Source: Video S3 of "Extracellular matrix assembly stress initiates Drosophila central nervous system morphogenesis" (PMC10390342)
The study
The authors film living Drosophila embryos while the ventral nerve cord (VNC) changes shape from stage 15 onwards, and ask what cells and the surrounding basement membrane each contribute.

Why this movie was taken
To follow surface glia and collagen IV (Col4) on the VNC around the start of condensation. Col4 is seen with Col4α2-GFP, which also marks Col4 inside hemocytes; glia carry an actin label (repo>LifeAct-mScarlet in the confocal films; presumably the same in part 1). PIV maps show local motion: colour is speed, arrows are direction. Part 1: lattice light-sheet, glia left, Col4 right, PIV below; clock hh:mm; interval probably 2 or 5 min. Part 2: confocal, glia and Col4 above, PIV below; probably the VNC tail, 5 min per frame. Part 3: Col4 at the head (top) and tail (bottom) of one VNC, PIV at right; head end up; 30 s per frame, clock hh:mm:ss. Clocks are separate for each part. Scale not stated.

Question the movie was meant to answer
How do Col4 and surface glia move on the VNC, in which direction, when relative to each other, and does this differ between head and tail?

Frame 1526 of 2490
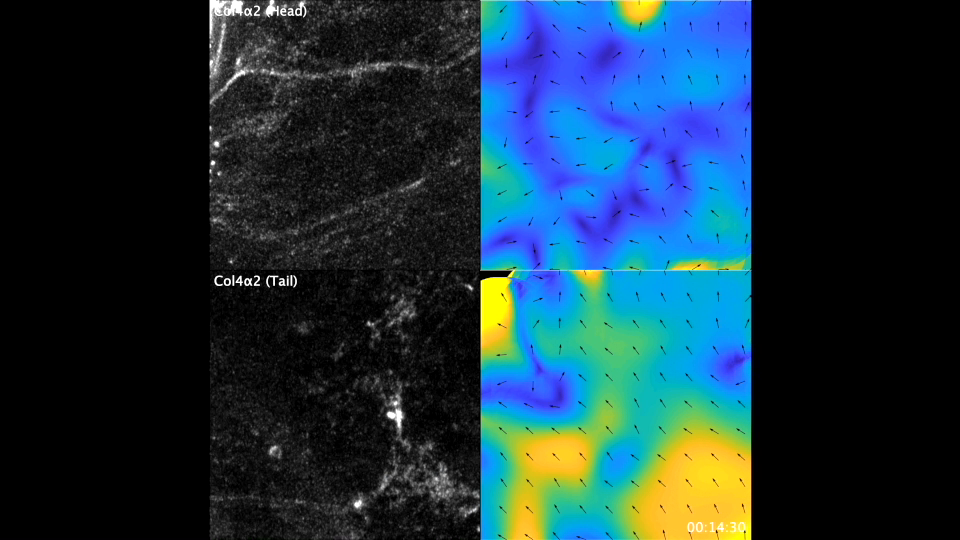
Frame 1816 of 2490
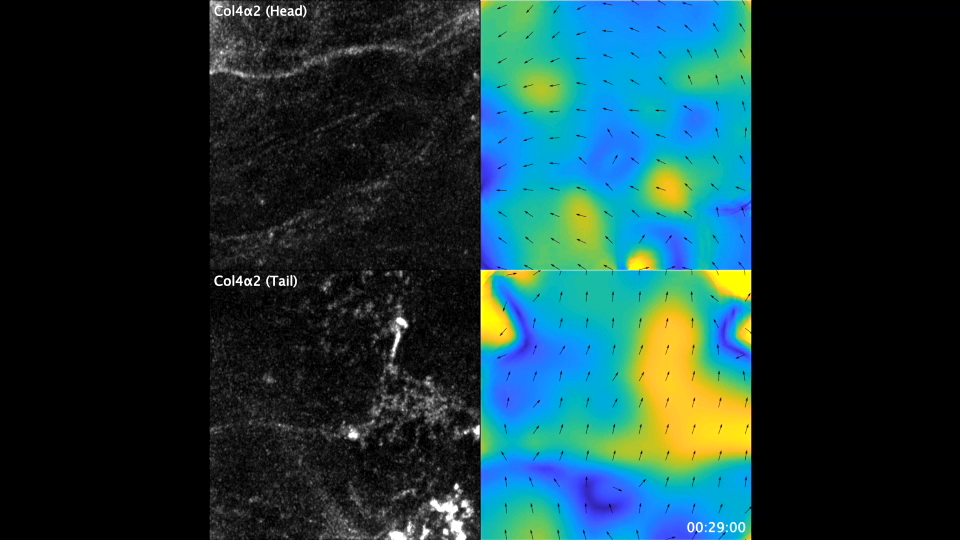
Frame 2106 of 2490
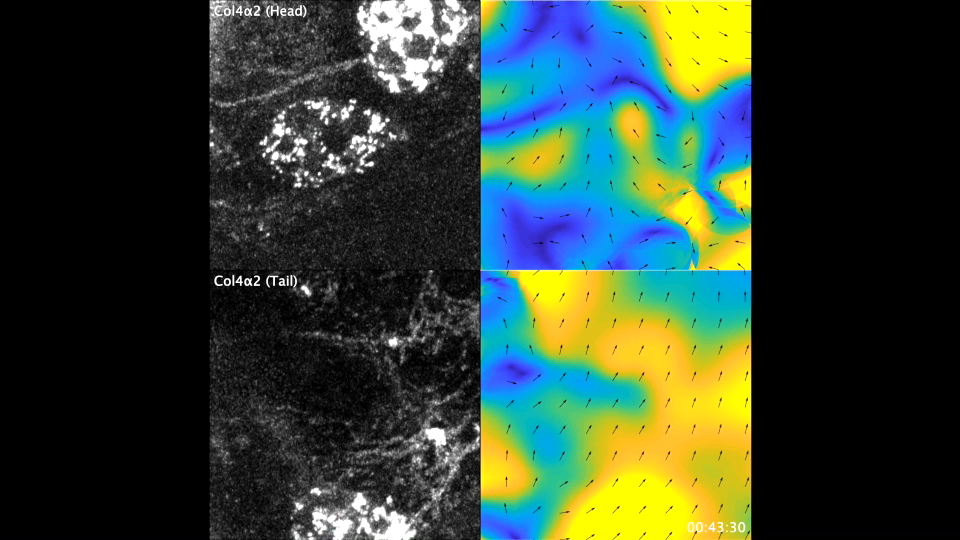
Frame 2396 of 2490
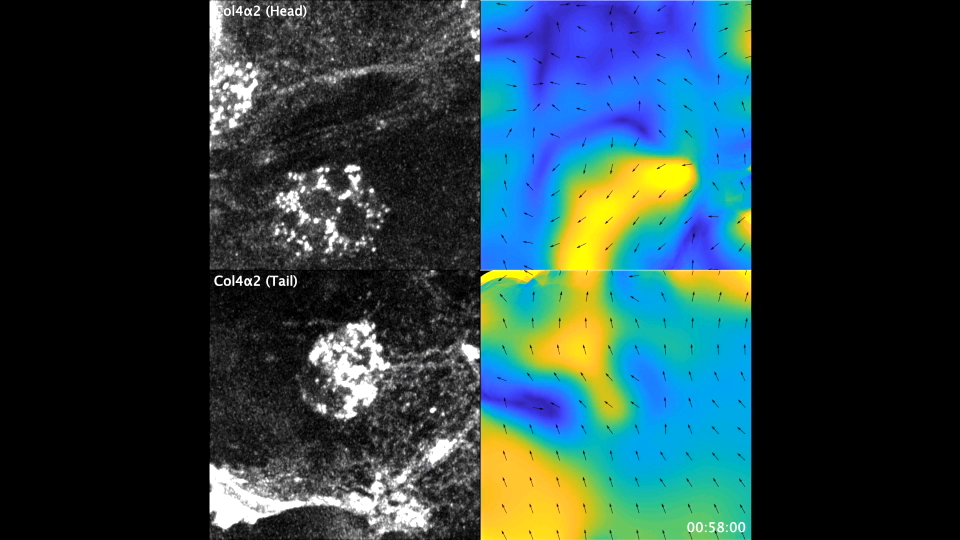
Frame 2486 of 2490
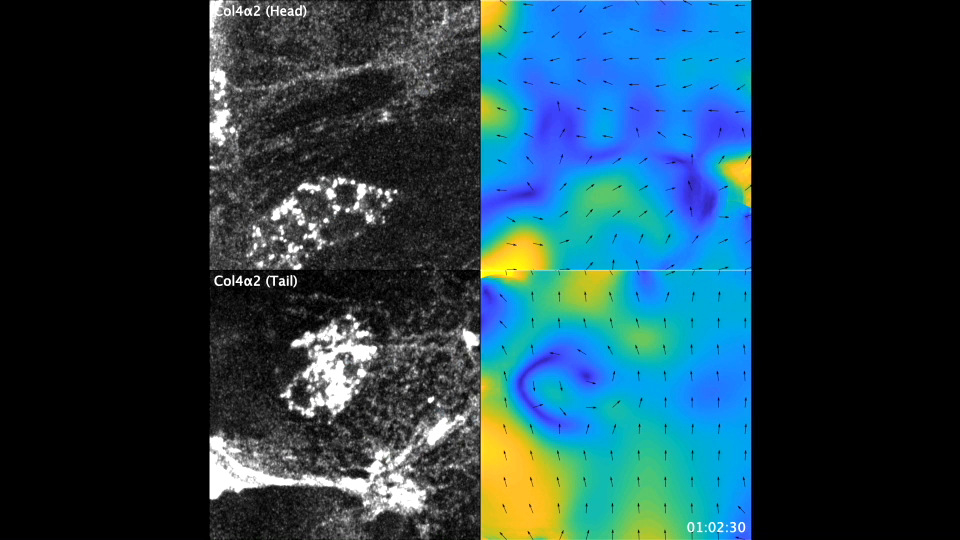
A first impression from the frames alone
Collagen nodes may be the rims of dorsoventral channels that pin the surface matrix to the cord. Seen: two bright nodes lie one behind the other along the cord. Fibrils radiate from each, and the first sits on a transverse strand. Around frames 1972-2037 small ring-like outlines with dark centres appear at or near the second node. The nodes advance headward together with almost constant spacing. Established (cited in the notes): collagen IV lines segmentally spaced dorsoventral channels. Inference: the nodes are channel mouths seen face-on, and the clefts and glial bars of part 1 are the same channels seen from the side. Radiating fibrils would then tie the surface sheet to anchors running through the tissue, which would explain why matrix and glia move together. The rings could instead be collagen-filled vesicles in a nearby hemocyte.

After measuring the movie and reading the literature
Collagen knots on fly nerve cord drift together
In one embryo, two bright collagen knots and a small ring beside one of them ride headward on the nerve cord at fixed spacing, but nothing measured shows that they are mouths of channels or that they pin the matrix; small gaps and dense spots in a forming surface membrane are the likelier reading.

What is missing comes first: no depth, no channel or segment marker in part 3, and no cut of the sheet. The channel and pinning claims need all three, and none can be run here. Everything on nodes comes from one tail field of one embryo.

Early in condensation a collagen IV sheet assembles on the fly nerve cord and flows headward. Two bright tail nodes were followed in 33 of 33 images; their distance stayed at 101.7 +/- 1.8 px for 16 min. Fig S4A prints the same pair, about 10.7 um apart. One ring is real: about 3.5 um beside the rear node, it held its offset in 9 of 10 images, seven of them after the neighbouring hemocyte had left. It therefore belongs to the matrix, not to that cell. Not everything kept step: the distance from the front node to a rod tip ahead varied between 115.6 and 132.8 px.

The channel reading is not supported. Clear clefts in part 1 are about 23 um apart, and 16-23 um for the last two clear gaps, wider than node spacing. This is moderate evidence: embryos differ, scale was transferred by image matching, and doubtful peaks behind the last clear cleft are 12-14 um apart, close to node spacing. Neither node shows a central hole, but both cores are saturated. The ring is beside a node, not its rim. A test for radial strands was null in 3 of 3 averages, without a positive control.

Pinning is undecided. Fixed spacing also fits a stiff sheet. In part 2 collagen lagged glia by 0-2 px per 5 min at the midline and 1-2.5 px to the side. The lag is smaller at the midline in 4 of 4 periods, a weak lean towards attachment, with overlapping quartiles.

The likelier account, about 65%, is a porous surface membrane in the making: dense deposits, strands and small gaps. Matsubayashi 2017 already reports hemocyte-laid puncta becoming fibrils, holes that close during condensation, and collagen in segmental channels. The source paper shows the nodes and reports the flow but does not discuss nodes or anchors. That these nodes and this ring are such deposits and holes is inferred.

One version survives: the rod tip and rear node were 200-211 px (21-26 um) apart, near one segment, so some deposits may sit over channels. A deep z-stack through the rear node would decide.

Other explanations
1. B and C are successive mouths of dorsoventral channels (first reader): about 12%.
For: Col IV does line segmentally spaced channels (PMC5714436) and part 1 shows clefts. Part 3 lies near the tail tip, where gaps shrink; automatic peaks behind the last clear cleft of frame 431 were 19-21 px apart (about 12-14 um), close to B-C, although no cleft is visible there.
Against: B-C is 10.7-12.7 um. Clear part 1 clefts are about 35 px apart (median, frames 431 and 461), and the last two clear gaps 25-36 px. The S1 20 um bar, transferred by an image match (factor 1.44, correlation 0.615), gives about 0.65 um/px, so about 23 um and 16-23 um. Ring is beside C, not its rim. Different embryos; moderate evidence.

2. Only a subset marks channels, such as A and C: about 15%.
For: A-C was 200-211 px in sampled images 1876-1936 (about 21-26 um), near cleft spacing. Two midline streaks in part 2 are about 130 px apart by eye, about 30-36 um.
Against: one pair in each recording, no depth, cord axis uncertain, A leaving the field.

3. Ring is a vesicle in a hemocyte: about 3% (a check against; true vesicle rings are seen inside other hemocytes).
4. Display artefact: under 2%; the nodes are in the published still.
5. Other attachment, e.g. to a single glial or median cell: about 4%; no glial channel in part 3.

PINNING: undecided. Fixed spacing also fits a stiff sheet. In part 2 Col4 lagged glia by 0, 0, 1 and 2 px per 5 min at the midline (58 of 90 windows accepted) and 1, 1.5, 2 and 2.5 px to the side (49 of 90). The lag is smaller at the midline in 4 of 4 periods, which leans towards attachment there, but quartiles overlap and it is one embryo.

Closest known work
PMC5714436 (Matsubayashi 2017; opened at matching passages) is nearest. Same: Col IV on the cord, in segmental dorsoventral channels, puncta from hemocytes becoming fibrils, sheet holes closing during condensation. Left as new: only that two particular tail nodes and one ring hold their spacing during the flow, in one embryo.
PMC10390342 (source; opened): prints the nodes in Fig S4A and reports the flow; does not discuss nodes.
PMC9905486 (opened at matching passages): segmental '3D nodes' 28 um apart, but of Fas2 axon bundles; different structure.

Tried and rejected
Raw-contour cleft finding failed; redone on straightened strips, where early frames still pick up hemocytes and peaks behind the last clear cleft are doubtful. Radial-order test: null, no positive control. S1 part 6 midline Col4 peaks (21-25.5 px) against nerve roots (38-44 px) would suggest about two per segment, but hemocytes and doubled peaks contaminate both, so it is not used. First part 2 slip test hit its search limit; repeated wider, keeping only windows with correlation above 0.5. C's track before about frame 1870 jumps between hemocyte granules and is dropped, with the A-C values that used it.

